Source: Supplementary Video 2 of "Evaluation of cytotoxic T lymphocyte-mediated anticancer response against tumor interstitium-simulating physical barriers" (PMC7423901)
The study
The authors culture mouse CD8+ cytotoxic T lymphocytes (CTLs) and mouse hepatic cancer cells in neighbouring channels of a microfluidic device and track individual cells. The channels are separated by a 30 µm PDMS wall crossed by slit channels 2 µm wide and 5 µm high, narrower than a T cell (7–10 µm), imitating narrow paths in tumor interstitium.

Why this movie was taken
It is an example of the pairing of P14 CTLs, specific for the GP33 antigen, with GP33-expressing HEPA1-6 cancer cells, apparently without added hydrostatic pressure. Phase contrast, 10X objective, no fluorescent marker; one image every 30 s. The printed clock (hh:mm:ss) runs from 00:00:30 to 07:30:30. Single panel: T-cell channel above, cancer-cell channel below, and between them the horizontal wall with bright vertical slit channels. The cancer cells were left to attach for about 5 h before the T cells were added. No scale bar is visible in the supplied frames.

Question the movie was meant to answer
How do the T cells behave around the wall and slits, and how do the cells in both channels move, interact and change in appearance over time?

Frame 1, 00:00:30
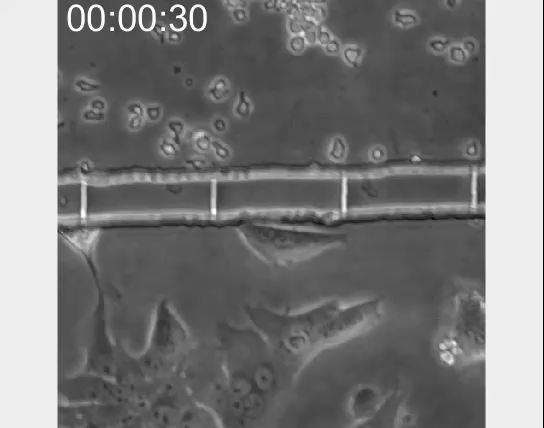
Two cell populations that would engage if they met are held apart by a wall they can cross only by squeezing. P14 CTLs carry a T-cell receptor for GP33 presented on MHC class I, and the HEPA1-6 cells below express that antigen. From other work, a CTL that recognises its target stops, forms a synapse and delivers perforin and granzymes. To get there it must crawl by actin-driven protrusion and myosin contraction, then deform its body, and above all its stiff nucleus, through a slit 2 µm wide. The experiment asks whether CTLs find and pass these slits, and what follows for the cancer cells.

Entry seems already under way. I see no clear CTL below the wall, but slits one and two are dimmer in their upper part than slit three, as a cell filling them would make them, and a round CTL sits over slit one's mouth. Many CTLs are elongated or teardrop-shaped, some with a narrow tail-like extension, suggesting polarised, motile cells; others are round, and some sit in a cluster, common in activated T cells. The cancer cells are well attached and spread, forming a sheet with visible nuclei; one lies flattened along the wall, and another is anchored beneath a slit by a long process. One rounded, lobed cell at the field's edge could be dividing, loosely attached or dying.

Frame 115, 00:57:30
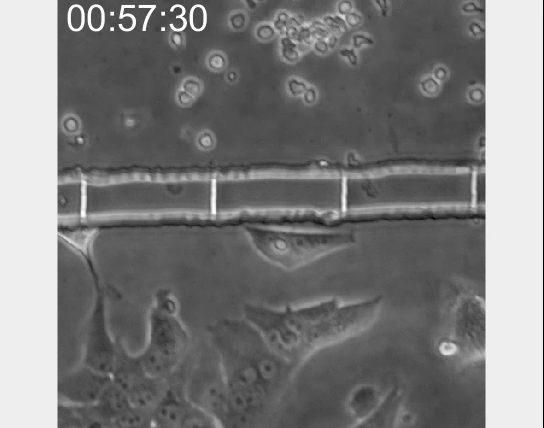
CTLs breach the barrier within the first twenty minutes and soon find targets. The cell that was inside slit two emerges by about 00:03:30, follows the wall and reaches the nearest end of the wall-hugging cancer cell by 00:08:30, first as a bright, irregular protrusion and by 00:19:30 as a compact round body on that end. A second CTL fills the same slit from about 00:07:30 to 00:19:30, comes out as a free cell, crosses the open channel and reaches the tip of a pointed cancer cell by about 00:31:30. The CTL over slit one instead pulls back by 00:05:30 and spreads along the wall, so insertion is reversible. The 13 minutes the second cell spends inside fits slow squeezing of its nucleus, though the nucleus itself is not visible.

Both visitors then stay, while CTLs above the wall keep changing position and shape. The first only shifts slowly toward the middle of its host. That fits antigen-triggered arrest, in which TCR signalling stops migration and builds a synapse, though simple adhesion or, for the first, internalisation is possible. The occupied tip has become blunter, but both hosts remain spread, so killing is not yet evident.

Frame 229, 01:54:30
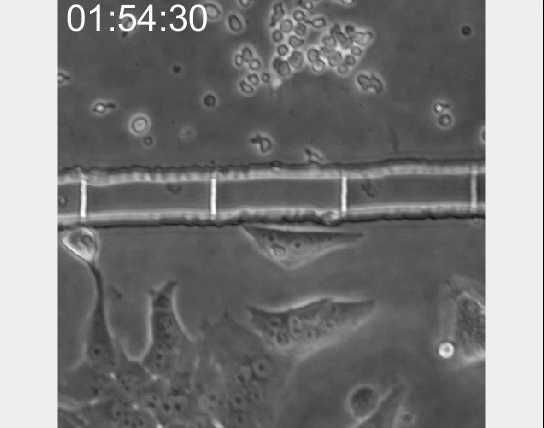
A CTL comes through the leftmost slit directly into the foot of the cancer cell waiting below. CTLs gather at slit one's upper mouth around 01:30:30; the slit then dims progressively from its upper to its lower end between 01:31:30 and 01:38:30 and clears, and by 01:42:30 a body of T-cell size sits in the triangular foot under the exit. By 01:54:30 the foot has become a rounded bulb. The rounding may reflect lost adhesion and actomyosin contraction provoked by the CTL, but spontaneous retraction or the start of mitosis is also possible.

Slit four shows that squeezing can fail late. A CTL enters at about 01:08:30 and pushes a small body out of the exit by 01:16:30, yet this body shrinks back by 01:24:30, and a cell reappears at the upper mouth as the slit clears at 01:27:30. Another CTL fills that slit from about 01:51:30.

The earlier visitors stay put. The one on the wall-hugging cell becomes less round, while the one on the pointed cell blends into a tip that has regrown two prongs, so it may be flattened or engulfed. Both hosts stay spread: prolonged contact has not produced visible killing.

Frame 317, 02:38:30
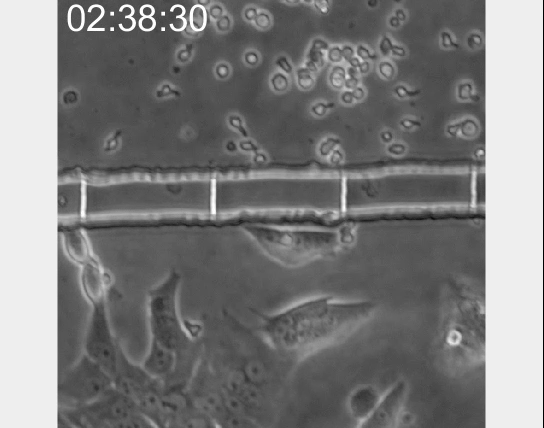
A cancer cell divides beside the wall, shortly after a CTL entered its foot. The bulb at the leftmost slit becomes a smooth sphere by 02:02:30, splits into two similar bodies by 02:24:30, and the daughters are elongating by 02:38:30. In dividing cells, cortical tension and osmotic swelling drive rounding [PMC7423972], and adhesion returns after cytokinesis. The CTL in the foot is no longer distinct, but the contact did not prevent division.

CTL entry quickens. Slit four, filled since about 01:51, clears at 02:06:30 as a body appears at its exit. Slit three is filled from 02:04:30 to 02:10:30 and delivers a CTL to the tip of the wall-hugging cell; another passes there between 02:33:30 and 02:35:30 and joins it. A CTL crosses slit two between 02:12:30 and 02:15:30, crawls toward slit one and attaches to the lower daughter by 02:32:30. Passages thus take from about three to sixteen minutes. Slit four is filled again from 02:25:30 but clears at 02:36:30 with no body at its exit, probably a withdrawal.

The wall-hugging cell's tip shortens, possibly by contact-induced retraction. Another CTL, arriving from beyond the field, crosses the channel at roughly 10 µm per minute, reaches the pointed cell by 02:22:30 and slows along its flank. No host clearly dies.

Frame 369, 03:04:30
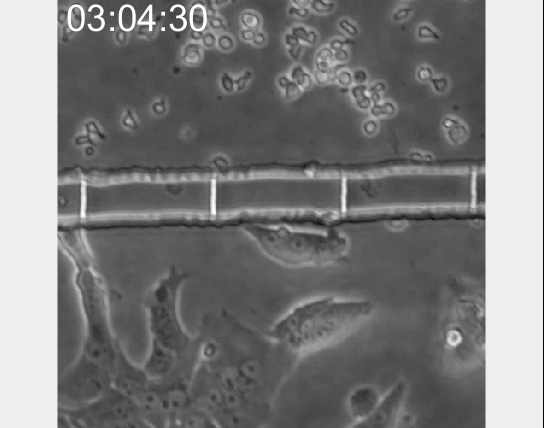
The new daughter cells have re-attached while CTLs keep sampling targets rather than visibly killing them. At the leftmost slit, the daughters flatten into elongated straps by about 02:51:30, with the upper one still anchored to the wall. This fits rapid rebuilding of adhesions after cytokinesis, and I see no sign that the small CTL beside them damaged either cell.

Slowing on the pointed cell was not lasting arrest. By 02:42:30 its CTL has left the flank for the edge of an adjacent cancer cell, where it rounds up and stays for over 20 minutes. On the wall-hugging cell, the first visitor shifts from the cell's middle to its wall-side edge by about 02:52:30 and settles there as a round bead. The two CTLs at its tip flatten by 03:01:30, leaving one dark bead and an irregular edge. A different free CTL enters from the field's edge near slit four at 02:58:30, while that slit stays bright, so it crossed elsewhere. The host stays spread, with clear nuclei.

Above, CTLs stream from the cluster to the wall, probe between slits two and three, and mostly disperse. Reaching the wall evidently does not guarantee passage.

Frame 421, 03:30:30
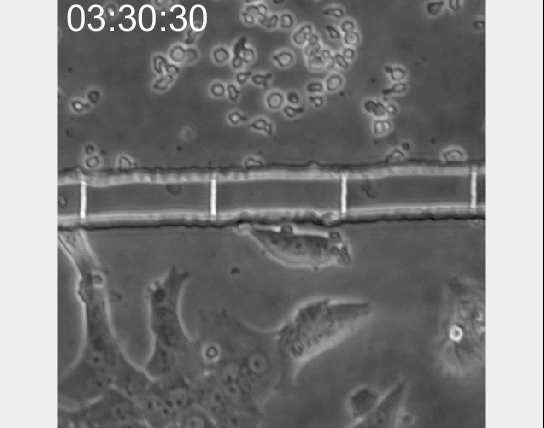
CTLs are converging on the wall-hugging cancer cell from both ends, with still no visible killing. The free cell near the fourth slit is gone by 03:08:30, when a round body of the same size appears at the host's near tip. If they are the same cell, it crawled about 30 µm in four minutes, a plausible CTL speed. It stays there and looks flatter by 03:30:30, as synapse formation or simple adhesion could produce.

A second arrival probably came through slit two. That slit dims at 03:12:30, a small body lies at its exit by 03:17:30, and it then moves along the wall to the host's opposite tip, where it remains. Guidance by host-derived signals is possible, but crawling along the wall could also bring it there.

The CTL at the sheet's edge stays round, now for over 45 minutes, while its neighbours stay spread. Above, a chain of CTLs reaches toward solid wall between slits two and three, then withdraws, suggesting local exploration rather than precise slit finding.

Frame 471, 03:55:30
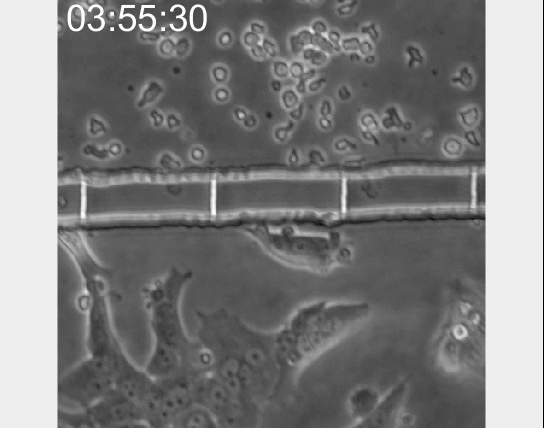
The engaged CTLs hold their contacts but keep reshaping, still without visible killing, and entry seems to have paused. On the wall-hugging cancer cell, the CTL at the tip nearer slit three changes from a flattened body to a compact round one by 03:55:30. A weakening synapse, or repositioning on the target, could explain this. The host stays spread. On the long process at the leftmost slit, a dark bump on the flank becomes a distinct round cell, probably a CTL that had been flattened there. The round CTL at the sheet's edge has now stayed over 70 minutes.

The isolated cancer cell far along the channel gains bright bodies and a thicker lower margin. This might mean more CTLs on it, partial retraction or early injury; its margin has not collapsed.

Above, CTLs reach the wall, and flattened ones lie along it on both sides of slit three, yet no slit visibly darkens. Some may crawl past the opening, perhaps because entry requires correct orientation and nuclear squeezing, though brief passages could be missed.

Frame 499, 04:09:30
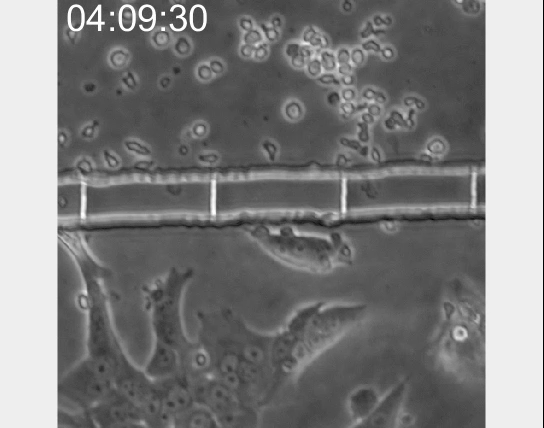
CTL entry has resumed, and this newcomer moves away from the nearest target. Slit three darkens from its upper end by 03:58:30, stays dim through 04:02:30 and is bright again by 04:04:30, as a deformed cell passing through would produce. A body then appears along the lower wall just beyond the exit, and by 04:09:30 a probable CTL lies about 30 µm away, toward slit four. The wall-hugging cancer cell sits on the other side of that exit, so attraction by the host did not override wall-guided or random crawling here.

The CTL at that host's near tip changes from round to angular, so it is still active; the host remains spread. Of two round cells on the leftmost process, one fades from view by flattening or leaving, while the other stays on the opposite flank. The CTL at the sheet's edge has stayed nearly 90 minutes.

Above, a CTL at slit one begins to dim only the slit's upper part from about 04:07:30, probably by inserting its leading end. CTLs gather at slit two and disperse without visibly darkening it. A chain then reaches from the main cluster toward slit three, showing that local crowding alone does not ensure entry.

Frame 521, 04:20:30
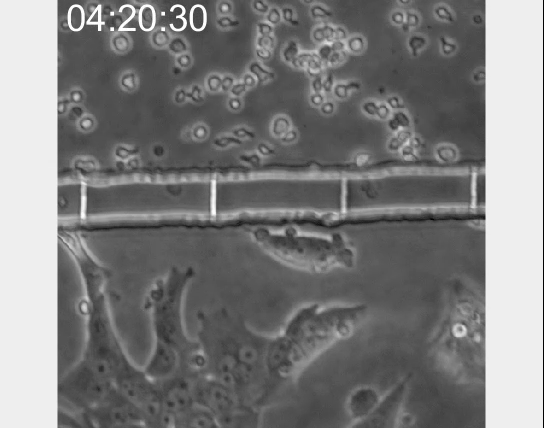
A CTL sampling the isolated cancer cell now gives it up for another target. A dark, angular body leaves that cell's margin around 04:12:30, crosses open space at roughly 10 µm per minute, and reaches the tip of the elongated cancer cell at the sheet's free side by 04:18:30. There it looks rounder by 04:20:30, perhaps the start of arrest, though two minutes of contact is too brief to tell. Leaving a living host fits failed or completed sampling, and the isolated cell has not collapsed.

The newcomer from slit three keeps crawling along the wall to slit four's exit, again bypassing the nearest host. Above, CTLs crowd slit three at 04:12:30, then most move toward slit four. One enters, and the slit dims from about 04:15:30, over its whole length by 04:20:30, so another passage is in progress; no body has emerged. At slit one, a CTL keeps only the upper third dim without advancing, as an inserted leading end would if the cell body, perhaps its nucleus, does not follow.

The wall-hugging host stays spread while its tip CTL flattens. A round cell still sits on the leftmost process.

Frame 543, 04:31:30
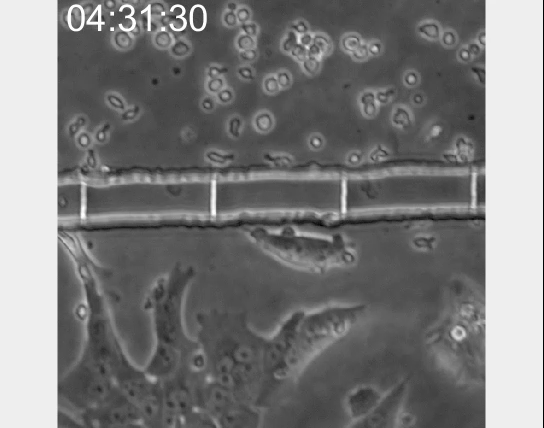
CTL entry through slit three is now well supported, and two arrivals show how differently they can search beyond it. The dimmed slit is bright again by 04:22:30, just as a small body appears at its exit, so the cell probably squeezed its nucleus through within about six minutes. It then crawls flattened along the wall, away from the wall-hugging cancer cell, covering roughly 40 µm by 04:31:30. The earlier newcomer leaves the wall near slit four by about 04:24:30 and turns back through open space toward that host. A host-derived cue is possible, but one reversal also fits random search.

Killing is still not visible. The tip CTL on the wall-hugging host rounds up again while the host stays spread, and the one at the sheet's edge has remained nearly 110 minutes. The recent arrival on the elongated cell at the sheet's free side stays as a distinct round body near its tip, now for about 13 minutes, so arrest there is plausible.

Above, the chain between slits three and four breaks up. At slit one the partial insertion is withdrawn by about 04:24:30, but from about 04:29:30 the slit dims again from above, so another CTL is probably starting through.

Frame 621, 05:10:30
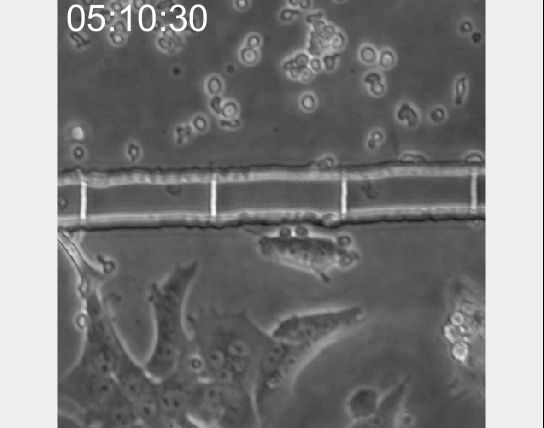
The isolated cancer cell is now the first strong candidate for a CTL kill. A CTL touches its free margin by 04:40:30; from 04:44:30 that margin pulls in, and by 04:48:30 much of the cell is a knot of bright, rounded bodies, still there at 05:10:30 with only a faint, fringed margin around it. Granzyme-triggered apoptosis could produce such contraction and blebbing. Some bodies are probably attached CTLs, but so fast a change that starts with the margin is hard to explain by crowding alone. Death is not proven.

CTLs also accumulate on the wall-hugging host. Both newcomers from slit three turn back: one slips between wall and host by 04:40:30 to lie beside the first visitor, the other reaches the near tip by 04:45:30, so about six CTLs now contact it. The host's opposite tip pulls in, leaving a thin strand, suggesting local loss of adhesion.

Entry continues. Slit one, filled since about 04:29, clears by 04:44:30 with a body in the foot below. Slit two is filled from 04:50:30 to 04:53:30; that CTL bypasses the wall-hugging host and reaches the leftmost process by 05:10:30. At slit four, a CTL dims the upper part from about 04:58:30. The CTL on the elongated cell's tip is lost from view after 04:58:30. The sheet-edge CTL has stayed nearly two and a half hours beside spread neighbours.

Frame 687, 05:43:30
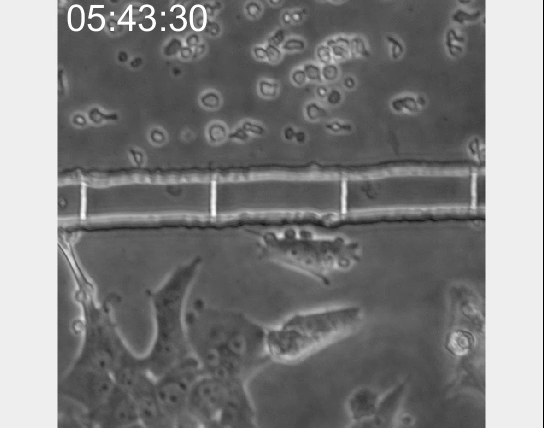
A cancer cell at the sheet's free side loses its hold abruptly. Until 05:42:30 the elongated cell there has a wedge-shaped body lying along its flank, apparently a second, apposed cell. Within about a minute, by 05:43:30, the wedge pulls in its trailing edge and becomes a compact, bright-edged body against the elongated cell. Actomyosin contraction with sudden loss of rear adhesion could do this, as could mitotic rounding or early injury. A CTL had sat on the elongated cell's tip until about 04:58, but no attacker is distinct on either cell now.

The isolated cancer cell is harder to read. Its knot of bright bodies condenses to one round, internally lobed body by 05:43:30, wider than a CTL, so it is not simply CTLs leaving. A broad, flat margin remains around it. The cell may have partly recovered, or a rounded, injured cell may lie on a neighbour at the field's edge.

The wall-hugging host now carries about three round bodies along the wall, and its tip near slit three turns ragged, perhaps early blebbing or simply attached CTLs. The long-resident sheet-edge CTL is no longer distinct by the end of this interval.

Above, a CTL over slit four repeatedly dims and clears the upper part of that slit until about 05:33:30, probing without entering, and another touches slit three's mouth at 05:16:30. No passage occurs.

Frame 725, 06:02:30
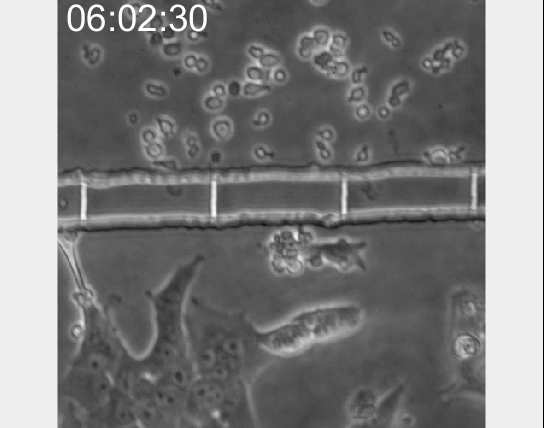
The wall-hugging cancer cell is now the strongest candidate for a CTL kill, after more than five hours of CTL contact. It holds its shape until about 05:50:30, then its trailing strand pulls in by 05:52:30, and by 05:56:30 the half farther from slit three has collapsed into a knot of rounded bodies that persists at 06:02:30. The other half shrinks to a dark, jagged remnant. Granzyme-activated caspases could do this by cutting adhesions and driving myosin contraction, which forces out membrane blebs. The bodies appear to outnumber the five or so CTLs seen there, and no slit darkens to supply more, so crowding alone explains this poorly. Without a death marker, apoptosis remains an inference.

The contracted cell at the sheet's free side stays elongated and tethered rather than becoming a sphere, which weakens the mitosis reading. A crease appears between it and the elongated cell.

Above, CTLs gather at the wall near slit four, then near slit three, without evident entry.

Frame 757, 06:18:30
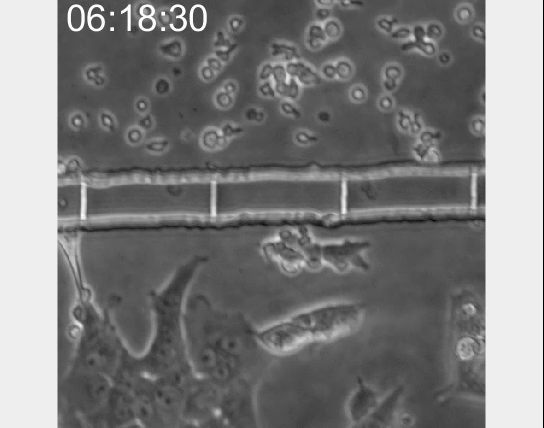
The wall-hugging cancer cell does not recover after its collapse, which strengthens the case for lethal injury. It never spreads again in this interval, and its half nearer slit three remains a dark, jagged remnant. The knot beside it loosens, with fewer round bodies and more angular ones by 06:18:30. Blebs may be resorbing or merging while attached CTLs crawl and flatten, but phase contrast cannot separate the two.

Elsewhere, CTLs keep sampling. One probably moves down the leftmost process toward another, and an extra round body joins the bright one on the isolated cancer cell, whose margin stays broad. The contracted cell by the sheet remains elongated, with a crease between it and its partner; two apposed cells explain that best.

Above, CTLs form a chain to slit two's mouth, and one goes in. The slit dims in its upper part from about 06:09:30 and along most of its length by 06:16:30, while the other CTLs disperse. Nothing has emerged by 06:18:30, so this cell is advancing slowly, perhaps held up by its nucleus; a 2 µm slit can evidently be entered quickly yet crossed with difficulty.

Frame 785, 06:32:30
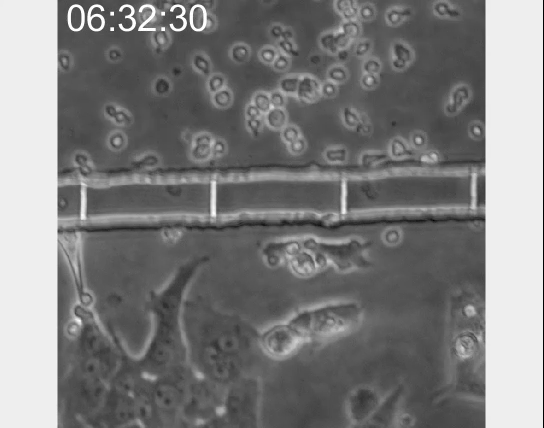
The contracted cell beside the sheet rounds up next to its elongated partner. It swells into a smooth-edged sphere mostly after 06:25:30, while the partner stays elongated. Mitotic rounding is likely, as with the earlier division, but detachment or early injury remains possible. A small round body appears on the partner from about 06:28:30; it could be a flattened CTL or a vacuole.

Two more CTLs reach the cancer-cell side. One is the slow traveller in slit two: the slit clears at 06:28:30, about 19 minutes after it dimmed, as a body emerges at the exit and follows the wall toward slit one, away from the nearest damaged target. The other comes in from the field's edge at 06:24:30 while slit four stays bright, so it crossed elsewhere; it crawls toward the wall-hugging cell, slowing by 06:32:30. At slit one, a CTL repeatedly dims the upper part from about 06:20:30 but gets no farther.

The wall-hugging cell stays a narrow, jagged strip. Its knot separates into a few round bodies, one larger than a typical CTL and perhaps a bleb. Persistent attachment means complete disintegration has not occurred.

Above, CTLs spread along the wall toward slit three without visible entry there.

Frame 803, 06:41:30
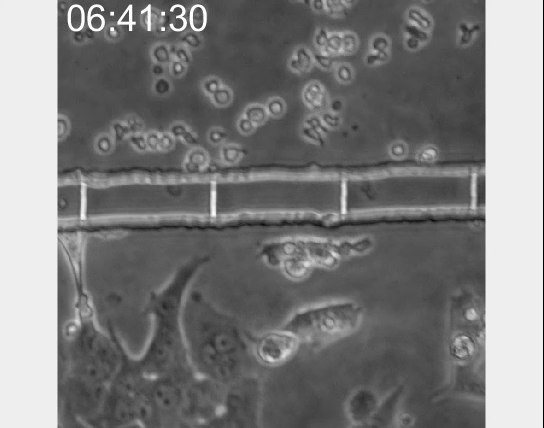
The wall-hugging cancer cell keeps contracting, and a new CTL has joined it. The newcomer from the field's edge near slit four reaches the cell's closer tip by 06:35:30, then elongates along it. By 06:41:30 that jagged half is a narrow, beaded strip. Continued adhesion loss and blebbing would fit, although attached CTLs may form some of the beads. Because the collapse came first, this arrival cannot have caused it.

The CTL that emerged from slit two crawls to near slit one, covering roughly 45 µm in about six minutes, then flattens against the wall, so neighbouring CTLs still choose different paths.

Above, a chain of CTLs reaches slit two and packs at its mouth by 06:38:30. The slit's upper part then looks dimmer through 06:40:30, probably a CTL inserting its leading end; no body has emerged.

The rounded cell beside the sheet becomes brighter and less smooth, with a narrower contact to its partner. No cleavage is visible, so injury or detachment remains as plausible as mitosis.

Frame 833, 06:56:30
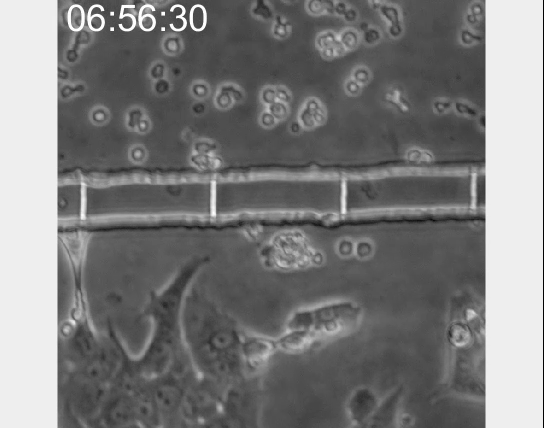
The wall-hugging cancer cell loses its remaining hold and rounds up, further supporting a CTL kill. Within three minutes, by 06:44:30, its jagged strip retracts into a compact, heavily blebbed mass and never respreads. Such speed fits stored actomyosin tension released as the last adhesions fail, probably under caspase cleavage. Two round bodies stay behind where its tip lay; these may be CTLs, including the recent arrival, or shed fragments.

The CTL that had flattened near slit one reverses along the wall. It covers roughly 70 µm past slit two and reaches the edge of the blebbed mass by about 06:54:30, so its earlier bypass was not a lasting choice. Attraction or wall-guided wandering could explain this.

Beside the sheet, the rounded cell elongates and pinches into two bodies joined by a narrow bridge by 06:56:30. This favours cytokinesis and makes injury, which I had left open, less likely.

Slit two is bright again by 06:44:30 without an emerging cell, so any insertion was abortive; CTLs remain crowded at its mouth.

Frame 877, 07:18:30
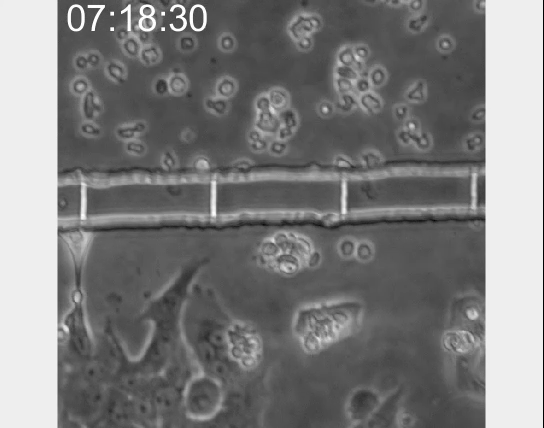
The cells beside the sheet collapse soon after the apparent division. The sheet-side daughter pulls away by 07:00:30 and spreads against its neighbour, joined to its sister by a thinning bridge; the sister retracts onto the elongated partner by 07:10:30. The sheet-side daughter then breaks into a blebbed knot between 07:10:30 and 07:14:30, and the sister and partner together turn lumpy between 07:11:30 and 07:14:30. Three bodies failing within minutes of each other fits apoptosis, with caspase-driven contraction and blebbing. A small round body stays on the partner until about 07:10, possibly a CTL, but no attacker is distinct on the daughters, so the cause is open.

Within the sheet, a cell at the base of the pointed cell becomes a large, smooth, thin-rimmed sphere between 07:06:30 and 07:10:30. Its smooth outline differs from the blebbed cells and resembles the rounding before the first division, so mitotic rounding is likely, though ballooning after injury is possible.

The returning CTL merges with the wall-hugging cell's blebbed mass by 07:04:30; the mass stays rounded, with coarser lobes. The bodies on the isolated cell persist.

Above, slit two's crowd shrinks to one cell, and CTLs reach slit three without visible entry.

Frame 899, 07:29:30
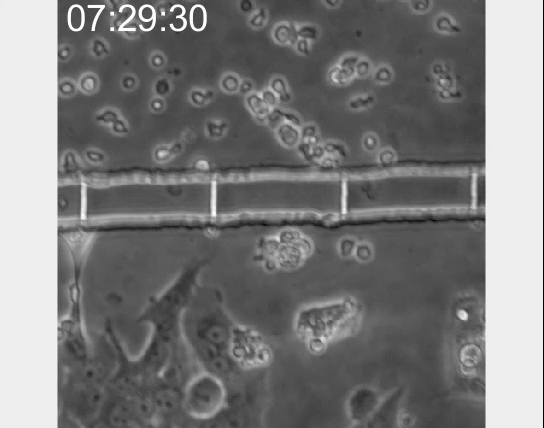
CTL entry through slit two resumes while the injured cancer cells break down without respreading. A CTL flattened along the T-cell side reaches that slit by 07:22:30 and is gone from the wall by 07:24:30; the slit is dim from 07:24:30 to 07:26:30, and a small body lies at the exit by 07:28:30, a passage of about four minutes. A chain of CTLs also reaches the wall beside slit three, which stays bright.

The sphere in the sheet is most likely a dividing cell. From about 07:20:30 a dark bar lies across its centre, as chromosomes lined up on a metaphase plate would look in phase contrast, and its outline stays smooth. No DNA label confirms this.

The wall-hugging cell's mass becomes finer and more irregular, and the collapsed bodies near the sheet turn granular, with shrinking blebs. Their failure to re-attach favours death. One of the two bodies left near the wall-hugging cell becomes angular, so it is probably a live CTL rather than a fragment.

At the isolated cell, the round body splits into two lobes while the broad margin beneath it persists, so which cell survives there is unclear.

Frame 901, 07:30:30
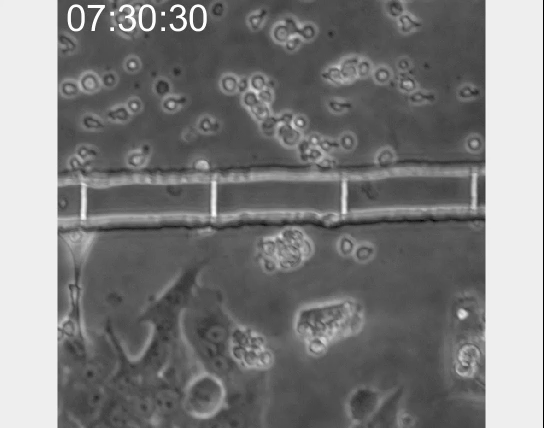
The newcomer at slit two's exit behaves like a live CTL: within a minute its rounded body flattens and lengthens along the lower wall, shifting slightly toward slit one. That fits the start of wall-guided crawling after its recent passage. All visible slits stay bright while CTLs above rearrange, including a pair near slit one's mouth and the chain beside slit three, so no new passage is evident.

Both bodies beside the wall-hugging cell's remains now change shape, the second from round to angular, so both are probably CTLs, not shed fragments. The blebbed mass and the collapsed bodies near the sheet do not respread, consistent with irreversible injury but not proof of apoptosis. The smooth sphere in the sheet keeps its dark central bar, consistent with a cell held in mitosis.

At the isolated cell, the large round body stays lobed over a broad margin. The movie ends with CTLs still active and cancer-cell outcomes mixed: probable deaths beside spread and dividing survivors.

